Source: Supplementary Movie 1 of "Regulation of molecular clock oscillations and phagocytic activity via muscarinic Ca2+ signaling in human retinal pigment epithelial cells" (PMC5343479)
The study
The authors made a cell line, hRPE-YC, from hTERT-immortalized human retinal pigment epithelial cells (hTERT RPE-1). It stably carries a Bmal1-luciferase clock reporter and the ratiometric calcium sensor YC3.6. They use it to study how the molecular clock, cytosolic calcium and phagocytosis relate to each other.

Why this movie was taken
It is the long-term calcium recording of the study. Cultured cells were treated for 1 h with 1 μM dexamethasone, rinsed, and returned to fresh medium before recording; no other drug is described for this recording. Single panel, 20x objective, wide-field fluorescence, in a chamber at 36 °C and 5% CO2. Image pairs (535 and 480 nm) were taken every 10 min for 3 days (432 frames). Virtual colour shows cytosolic calcium: warmer colour means higher calcium. Luciferase is not shown. Events faster than the 10 min sampling are not properly resolved. No scale bar or clock is known.

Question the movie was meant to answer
How does cytosolic calcium in individual cells behave over three days, and does its baseline vary with time of day?

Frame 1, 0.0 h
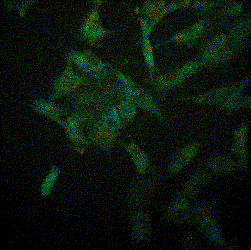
These are human retinal pigment epithelial cells, immortalized with telomerase and still able to migrate and divide. Each carries YC3.6 in its cytosol, where calcium binding to the sensor's calmodulin brings its two fluorescent proteins together and raises the 535/480 ratio. Resting cytosolic calcium is typically near 100 nM, because pumps in the plasma membrane and ER continually remove what leaks in; opening of IP3 receptors or entry channels produces brief rises. The dexamethasone pulse activates glucocorticoid receptors, which in other cells induce Per1 and bring individual clocks into a common phase. The recording asks whether baseline calcium then rises and falls over about a day, and how individual cells signal on top of it. Sampling every 10 min can follow a baseline but will catch short transients only by chance.

At the start, the cells form a sparse, subconfluent culture: many are spindle-shaped, some overlap in a loose central cluster, and others lie alone, so they are not yet a cobblestone epithelium. Most show low to intermediate ratios, consistent with rest, and no cell clearly stands out with a calcium surge. Slightly different averages between cells may reflect different set points, but pixel noise prevents reading subcellular gradients.

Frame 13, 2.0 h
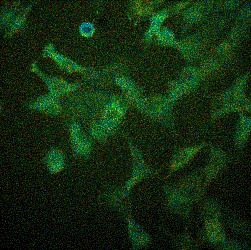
The culture is proliferating while its clocks run. Near the top, a thin spindle cell retracts and rounds by 0.7 h, becomes two touching round bodies by 1.3 h, and these spread again by 2.0 h. That order and pace fit mitosis: cortical actomyosin contracts and adhesions loosen, the cell cleaves, and the daughters re-attach. A neighbour, still elongated at 1.7 h, is a compact sphere at 2.0 h, probably also entering mitosis; the lone rod-shaped cell at the cluster's edge has rounded less completely, so its fate is unclear.

Calcium signalling has already begun in the cluster. A broad flat cell at its centre is raised on and off between about 1.2 and 1.7 h, and an elongated cell at its lower-left edge spikes at 0.8 and 1.5 h and is low in between, as expected if release or entry recurs and pumps clear each load within minutes. The rounded cells instead read toward lower ratios; their thickness could bias the ratio, and 10 min sampling could miss brief mitotic transients. Meanwhile, cells at the cluster's margin elongate and extend outward, as migrating cells do. Two hours is too short to reveal a daily rhythm.

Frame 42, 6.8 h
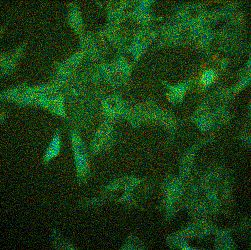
Several cells complete division while two neighbours in the cluster fire calcium spikes repeatedly. The sphere noted at 2.0 h is a two-lobed pair by 2.3 h and then spreads, supporting mitosis. Further pairs form beside the cluster at 3.0, 3.3 and 3.8 h and at lower right at 4.8 h; another, near the right, forms by 6.0 h and has separated by 6.8 h. The lone compact cell instead elongates without visibly dividing so far.

The elongated cell at the cluster's lower-left edge is raised near 2.3, 2.8–3.0, 3.7, 5.3–5.7 and 6.7 h, sometimes strongest toward one end, and returns near baseline each time. The adjoining flat cell is raised at 2.2, 2.5–2.7, 3.2, 4.2–4.3 and 4.7–5.2 h. These are trains of brief spikes rather than sustained elevation, probably stores that empty, refill and release again, with pumps clearing each load. Because both cells fire many times, with the flat cell sometimes first, sometimes second and sometimes at the same time, their order gives no good evidence that one triggers the other. Other rises near the top edge, upper right and lower right are scattered, with no shared baseline shift.

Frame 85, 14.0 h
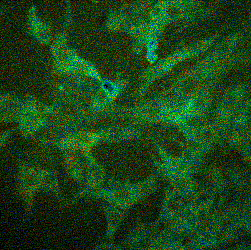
Individual cells spike again and again on their own schedules as the culture fills in. In the central cluster one cell, or a cell and close neighbours, surges at 7.2, 7.5, 8.5, 10.3 and 11.3 h, each time back near baseline 10 min later; a weaker rise follows at 11.7 h. A cell on the cluster's lower-left margin does the same at 9.8, 11.2, 12.0–12.2 and 13.7 h, and a broad flat cell and a lower-right cell are raised together at 12.8 h. Their separation argues against one wave crossing the layer. Recurrence at irregular intervals of about 20 min to 2 h suggests repeated release or entry cleared quickly by pumps.

Divisions continue. The lone compact cell noted earlier is a sphere at 7.2 h and a pair at 7.3 h, so it was viable and cycling. A lower-right cell round at 9.2 h is a pair at 9.5 h, and the isolated sphere at 12.8 h is a pair at 13.0 h. Two dark-centred, low-ratio spheres form near the upper cluster by 13.7 h; one looks two-lobed at 13.8 h and the other is a clear pair at 14.0 h, so the dark centre belongs to thick mitotic cells, not damaged ones. Cells on the right form a more continuous, aligned layer. No shared baseline shift is evident.

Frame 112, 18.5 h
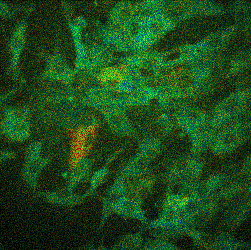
Division and brief calcium spikes continue side by side, and the layer is closing its gaps. The spindle cell at upper left, still stretched at 16.0 h, is a dark-centred sphere at 16.3 h and two touching bodies by 16.7 h, and its daughters are spreading again by 17.7 h, so rounding and cleavage take about half an hour. A second cell at lower right is a sphere at 16.3 h and a pair at 16.7 h. The dark-centred cells of 14.0 h have flattened by 15 h, consistent with daughters re-attaching.

Calcium rises appear in scattered cells. A cell below the central cluster fires at 16.5, 18.2 and 18.5 h and is low between, so it repeats rather than starting anew. Others are raised in the cluster at 16.0 h, at lower right at 14.7 and 17.0–17.5 h, at upper right at 17.7 h and at the top edge at 18.0 h, most of them for one frame only. This suggests local release or entry followed by pump clearance within about 10 min, with no travelling wave. The resting ratio of the field has edged slightly lower, cell-free areas included, so sensor bleaching could contribute. Meanwhile, spreading cells have broken up the large central gap.

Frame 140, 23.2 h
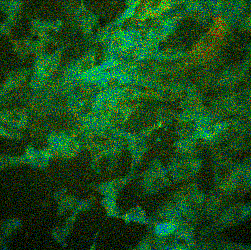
Cell division becomes especially frequent, while calcium spikes repeat in the same few cells. A sphere left of the cluster at 20.8 h is a touching pair by 21.2 h. Two more pairs appear near the lower edge at 21.7 h, several rounded bodies lie there at 22.3 h, and a dark-centred cell in the cluster is two bodies by 22.3 h. Most have spread or left view by 23.2 h. Daughters of the early divisions may be reaching their next mitosis together. Circadian gating, reported in some cultured cells but absent in others (PMC4299496), is possible but untested here.

The cell below the cluster is not continuously raised. It spikes at 19.3, 19.7, 20.3, 21.2, 22.2 and 22.8–23.0 h, falling near baseline between spikes. Its repeated recovery, attached and motile, shows that the loads are survivable. A patch in the upper cluster fires at 19.7, 20.0 and 20.7 h, and a cell at the top edge at 18.8, 19.5 and 21.8 h. Each keeps its own irregular timing, suggesting stores that refill and release again. Elongated cells at upper right and top are raised at 23.2 h.

Gap closure is not steady: margin cells withdraw and reopen space at lower left. The field's resting ratio drifts slightly lower, with no daily swing evident.

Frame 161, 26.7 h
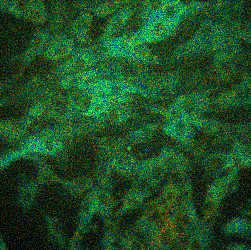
Calcium signalling remains brief and cell-by-cell just past the first full day. The cell below the cluster spikes once more at 23.3 h and is at baseline by 23.5 h. The upper-right cell raised at 23.2 h is near baseline at 23.7 h, and a cell in that area is raised again at 26.0 h and low 10 min later. If it is the same cell, it probably refills its stores and fires repeatedly, here hours apart. An elongated cell in the central cluster surges at 24.3 h and has recovered by 24.5 h, while its neighbours stay low. A broad flat cell at lower right is moderately raised at 26.7 h.

Divisions continue. Left of the cluster a sphere at 24.5 h is a pair at 24.7 h. At the sparse right margin, one cell compacts at 25.0 h, is waisted at 25.5 h and lengthens and spreads by 26.7 h. Just below it, another is a sphere at 25.5 h, waisted at 25.8 h and flattened by 26.7 h, consistent with mitosis. Spindle cells are also extending into the lower gap.

The field's resting ratio has continued to drift lower, in cell-free areas too, so bleaching of the sensor is as plausible as a fall in calcium. No daily swing is visible.

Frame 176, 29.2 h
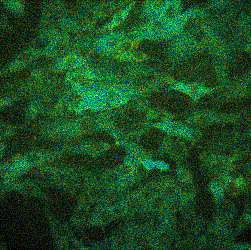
Mitosis is again frequent, while calcium rises stay local and brief. At the edge of the lower cell sheet, a cell still elongated at 28.3 h is a compact sphere at 28.7 h and two touching bodies by 29.0 h, so rounding and cleavage take under an hour. Low-ratio rounded cells also appear in the central cluster from 28.0 h, including a pair at 28.3 h, and have flattened by 29.2 h. Others round at the top and right margin. Divisions spread across roughly 21–29 h weaken the idea of a tightly synchronized burst, though loose circadian gating remains possible.

The raised lower-right cell stays up to 27.0 h and is near baseline by 27.5 h, probably through pump clearance, and a strip in that area is weakly raised again near 28.3 h. A cell at the top edge, in the position of the one that fired about a day into the recording, is weakly raised at 26.8 h and strongly at 28.2 h, falling within 10 min. A weaker patch in the upper centre peaks near 28.0 h, fades, and faintly returns at 29.2 h.

Spreading cells fill the lower-centre spaces, but the lower-left corner empties further, so migration redistributes cells. The slow downward drift of the whole field's ratio continues; no daily swing is seen.

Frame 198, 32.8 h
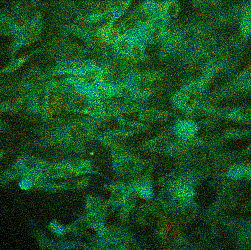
The culture enters another cluster of divisions while one cell fires a regular train of calcium spikes. In the lower-left sheet a cell is raised at 30.7, 31.0, 31.3, 31.7, 32.0, 32.3 and 32.7 h and low in every frame between, then quiet. Seven rises spaced 20 min apart, strongest in mid-train, suggest an oscillator such as cyclic store release and refilling. Because 20 min is the shortest period this sampling can show, the true rhythm may be faster. A top-edge cell spikes more slowly, at 29.7, 30.8 and 31.7 h. The upper right is raised at 31.0 and 32.2 h, and a faint lower-right rise remains at 32.8 h.

At the right margin, a flattened cell is a sphere at 31.7 h, two round daughters at 32.2 h, and spreading by 32.8 h. Near the lower-left gap, another sphere at 31.7 h is a rounded pair by 32.0 h. A broad cell right of centre has newly balled up, probably entering mitosis. Just above it, the cell that compacted from 29.8 h had a dark centre at 31.0 h and then elongated and flattened, again favouring a thickness or saturation effect; two daughters were not resolved.

The field's resting ratio keeps drifting lower. The lower-left gap widens as margin cells withdraw.

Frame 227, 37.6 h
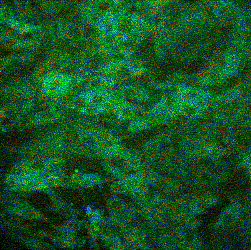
Division and migration are now closing the lower-left gap, reversing its earlier widening. From 33.7 h, cells below it extend narrow processes upward, and by 37.6 h they have broken it into small pockets. Actin-driven protrusion into free space probably drives this. The cell that balled up right of centre was indeed in mitosis: it is a touching pair at 33.7 h and has flattened by 34.5 h. Rounded pairs also appear at upper left at 34.5 h, then at the right margin and above the gap at 35.3 h. Dark-centred bodies in two of these pairs spread again, further evidence that such cells are viable.

Calcium rises remain local, but some are strong. The top-edge cell surges at 33.5 and 35.0 h, each time for a single frame, and a central-cluster cell at 37.3 h. A diffuse upper-right area is raised repeatedly, at 34.5, 35.7–35.8 and 36.5 h, and a slender patch there is mildly raised at 37.6 h. A broad lower-right area is briefly raised at 36.3 h. Repeats spaced about an hour apart in the same places point to cells that refill and fire again rather than to isolated accidents. No daily swing in the baseline is visible.

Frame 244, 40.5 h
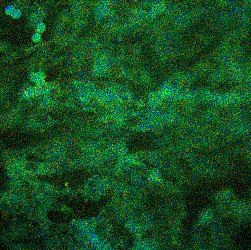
The culture passes through another dense run of divisions, while calcium rises stay brief and local. A cell right of centre compacts at 38.1 h, is a sphere at 38.6 h, a two-lobed pair at 39.0 h and flat by 39.5 h. A lower-left sphere becomes a pair between 38.1 and 38.6 h. At upper left, a strikingly dark-centred cell at 39.8 h has split into two bodies by 40.3 h, and two more rounded cells are touching pairs by 40.5 h, direct evidence that dark-centred cells can complete cleavage. Such clustering could reflect related cell-cycle ages or loose clock gating; the images cannot separate them.

At 38.1 h a top-centre cell and an upper-right area are strongly raised together, and the same two places are raised together again at 39.3 h, low at 38.3 h and at 39.5 h. Repeated coincidence hints at a shared input or coupling, but the upper-right area also fires without the other, so chance remains possible. A slender cell in the lower-left sheet is raised from 38.3 to 38.7 h, one of the few rises spanning three frames, then weakly at 39.2 h. Pumps probably clear most loads within 10–30 min. No daily swing is visible. The lower-left pockets persist and space opens at lower right, so migration is still redistributing cells.

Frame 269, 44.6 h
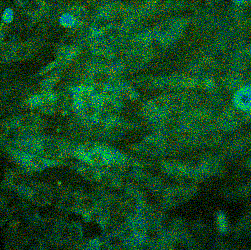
A flurry of calcium rises is followed by an unusually quiet spell, and division pauses and then resumes. An upper-right rise at 41.1 h is gone by 41.3 h. At 41.7 h several separate patches across the upper layer are raised together, including a slender cell left of the central cluster. A cell in the lower-left sheet then surges at 42.1 and 42.5 h, low in between, and a top-centre cell joins at 42.5 h. A faint rise spreads over the upper and central layer through about 42.7 h but not the lowest part, so it is probably cellular rather than a change affecting every cell equally; its cause is unknown. After 43 h hardly any rise stands out. The surging lower-left cell stays extended, consistent with pump clearance without injury. This is a passing episode, not a daily baseline change.

The upper-left daughters are re-attaching: the inner pair has flattened by 41.1 h and the corner pair is no longer rounded by 42.6 h. Few cells are rounded at 42.6–43.3 h. A broad cell at the right margin then balls up at 44.0 h and has a dark centre by 44.6 h, when two more compact cells appear at upper left, probably entering mitosis. The lull could be chance in a small field. The lower-left pockets narrow, but the lower-right gap persists, with a compacted cell of uncertain fate inside it.

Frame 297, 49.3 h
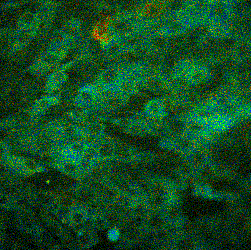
The culture resumes dividing at about two days, and calcium spikes return after the quiet spell. Right of centre a sphere at 45.1 h is a pair at 45.3 h, and a pair in the centre follows at 47.3 h. At the edge of the lower-right gap, a cell compact at 47.8 h is two separate round bodies by 48.3 h and is spreading by 49.3 h, consistent with cleavage and re-attachment. A cell at the right margin, round at 46.1 h, is a pair by 47.0 h, and a dark-centred sphere above it at 47.8 h has flattened by 49.3 h. The cells noted as rounded at 44.6 h re-spread by about 46 h, but their daughters were not resolved.

Virtually no cell is clearly raised from 45 to 46.8 h. Then a central-cluster cell fires at 47.0, 48.3 and 49.0 h, and an upper-centre cell at 47.5 and 49.1–49.3 h, each low within 10 min or so and out of step with the other. A weaker rise in the lower-left sheet accompanies the first. Such interleaved trains suggest that each cell empties and refills its own stores. No daily swing is visible; the field's ratio continues to drift slowly lower. Spreading cells narrow the lower-right gap, though space opens at the right margin.

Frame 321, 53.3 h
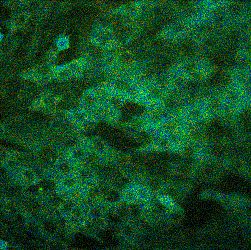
Division continues through the start of the third day while the same cells repeat their calcium spikes. Right of centre, a compact cell at 50.0 h becomes two round daughters by 50.6 h, which re-spread by about 52 h. At upper left, a dark-centred sphere at 50.6 h is a touching pair at 51.3 h and flat by 52.0 h, again consistent with normal mitosis. Pairs appear near the lower edge at 49.7 and 51.3 h. A lower-right sphere at 52.6 h is two-lobed at 53.0–53.2 h and flattening by 53.3 h, so it too probably cleaves; a new sphere has formed at upper left.

The upper-centre cell, low by 50.0 h, surges again at 51.1 h, 52.5 h and 53.2 h, so its activity recurs about every 40–80 min here. A central-cluster cell is strongly raised at 50.6 h and near baseline by 50.8 h, probably through pump clearance. Weak rises occur in the lower-left sheet at 49.5 and 50.6 h, and a dim, broad area at the left margin is raised at 52.2 h. Different cells keep different intervals, with no daily swing in the baseline visible.

Spreading cells fill the lower-left pocket, while the central and lower-right spaces widen, so closure remains reversible.

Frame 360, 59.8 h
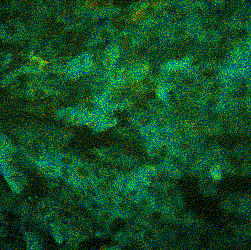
The cells keep dividing and rearranging well into the third day, with calcium spikes still confined to single cells or small patches. The upper-left sphere from 53.3 h is two-lobed at 53.5 h and drawn out into slender, re-spreading bodies by 54 h, so it probably divided. Near the bottom centre, a cell round at 54.0 h is two rounded bodies at 54.3 h and has flattened by 55.5 h. Below the central gap, one sphere at 58.0 h is a pair at 58.2 h, and a second compact cell at 58.5 h is an adjacent round pair at 58.6 h that has spread by 59.8 h. Another pair forms at lower left by 59.2 h.

The upper-centre cell that fired repeatedly before 53.3 h fires again at 53.7, 54.3–54.5, 56.3 and 59.2 h, now at longer intervals, while its neighbours mostly stay low, as expected of local release or entry cleared by pumps. An upper-right cell is raised at 54.8–55.2 h. A dim area at the left margin is weakly raised at 55.0, 56.6, 58.6 and 59.7 h, and patches at upper left and near the top edge at 59.8 h. No daily swing is visible.

The central gap widens until about 58.6 h, then narrows slightly as margin cells spread, while space opens at lower left.

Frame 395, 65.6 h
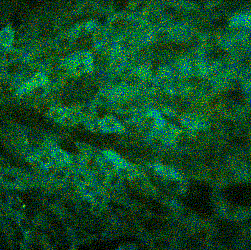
The cells are now closing their gaps more effectively, while dividing and firing small, local calcium spikes. Spreading margin cells reduce the central gap to a narrow cleft by 62.6 h, but it has not sealed by 65.6 h. A cell extends across the lower-right space and splits it in two, and flat cells occupy much of the lower-left space, probably through actin-driven protrusion.

Mitosis persists in this crowded layer. Spheres cleave into pairs below the cleft at 60.8 h and in the lower-left gap at 61.3 h; there a second sphere, round at 62.0–62.3 h, is a pair at 62.5 h and no longer compact by 63.6 h. At upper left a sphere at 62.8 h is a pair at 63.2 h. Few cells are rounded from 63.5 to 65.6 h, which could reflect crowding or simply chance in a small field.

A patch near the bottom is raised at 60.8 and 62.6 h, and the upper-centre area at 61.7 h. A left-margin area is raised at 61.8, 64.3 and 64.6 h, again for one frame each time, suggesting repeated release or entry and fast clearance. Most are near baseline by 65.6 h. The field's resting ratio is lower than on the first day, in cell-free areas too, with no daily swing.

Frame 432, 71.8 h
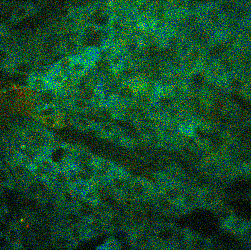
Single cells keep firing calcium spikes to the end of the third day, while the layer closes its spaces only in part. A dim cell at the left margin is raised at 66.0, 67.0, 69.2 and 70.5 h and again, strongly, at 71.8 h, near baseline in between. At 69.2 h it coincides with patches beside the cleft and toward the right margin, and at 70.8 h a cell on the cleft's lower edge is raised, low by 71.8 h. These cells are separated, so independent release or entry cleared by pumps remains the simplest reading.

That dim cell lies near the cleft's former left end, so the "cleft" may partly hold thin or weakly expressing cells; the lower-right spaces are darker. The pocket below the cleft shrinks and rounds, probably by margin spreading.

Division has not stopped. A cell near the cleft's right end compacts at 66.6 h, is two-lobed at 67.2 h and re-spreads by about 68 h, and a sphere near the top at 70.5 h is a small pair at 70.8 h. The field's ratio has drifted lower over three days, with the high-ratio share of the cells' signal roughly halved. It also falls in cell-free areas, so bleaching of the sensor's yellow acceptor, known to be photolabile (PMC5607329), could explain it. No cycle of about a day is detected on top.

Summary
RPE-YC cells keep resting calcium low: pumps return it to the ER or expel it, against leak, release and entry. Over three days single cells repeatedly departed from rest in brief spikes while the culture grew from sparse spindle cells (0 h) into a crowded, incomplete layer (71.8 h). About 200 clear rises could be separated from noise; three quarters lasted one frame, and nearly all two frames at most. The same cells fired many times: one below the central cluster from 18.2 to 23.3 h, one at the top edge from 18.0 to 35.0 h, one in the upper centre from 47.5 to 59.2 h. They stayed attached and recovered, probably by pumping calcium out within minutes.

Meanwhile, cells rounded, cleaved and re-spread, often within two hours (0.7–2.0, 16.2–17.7, 28.3–29.2 and 50.0–52 h). Few were rounded late on, but divisions continued to 70.8 h. Gaps closed and reopened: the lower-left gap widened around 32.8 h, was invaded by 37.6 h, and spaces remained at the end. Growth accompanied calcium signalling, but the movie does not show that either drives the other.

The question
Partly answered. Individual cells mostly sit at rest, interrupted by irregular trains of short spikes. The number of cells rising in one frame is close to that expected if they fire independently, and spike counts show no daily cycle. A busy spell at 41.1–42.7 h was followed by a quiet one to about 47 h, seen only once.

The baseline is not constant: the whole field's ratio drifts lower, mainly from about 14 h, and the high-ratio share of the cells' signal roughly halves by the end. Cell-free areas fall too, so sensor bleaching or background could explain it. On top of this trend no 24 h swing was found in the field average; any is about 1% of a typical spike on the colour scale. That does not exclude rhythms with different phases in different cells, which would cancel in an average. Luciferase is not shown, so clock phase is unknown. Calibrated ratio traces from tracked cells, with background and transients removed, are needed.

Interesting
First, some cells behave as oscillators. A lower-left cell alternated high and low for seven cycles, 20 min apart (30.7–32.7 h); others repeated at about 1–2 h. I am confident that the spikes recur, but not of their true period, because 20 min is the sampling limit and faster rhythms would be aliased. Image every few seconds, blocking store-operated entry, IP3 receptors or gap junctions separately. Two upper cells rose together twice (38.1 and 39.3 h); coupling is possible but unproven.

Second, mitotic rounded cells repeatedly read low (2.0, 32.8 h), and dark-centred ones cleaved normally. Entry may be reduced in mitosis, as reported in other cells, but thickness or saturation could bias the ratio. Confidence is low; compare with a calcium-insensitive YC3.6 variant and a chromatin marker.

Third, divisions seem to bunch (about 21–29, 31–34, 38–40.5 and 45–52 h), with a lull near 42.6 h. Shared cell-cycle age, clock gating or chance could explain this. In NIH3T3 fibroblasts, dexamethasone aligned clocks but left division times mostly random (PMC4299496). Confidence is low; track lineages alongside Bmal1-luciferase, with and without dexamethasone and in clock-deficient cells.

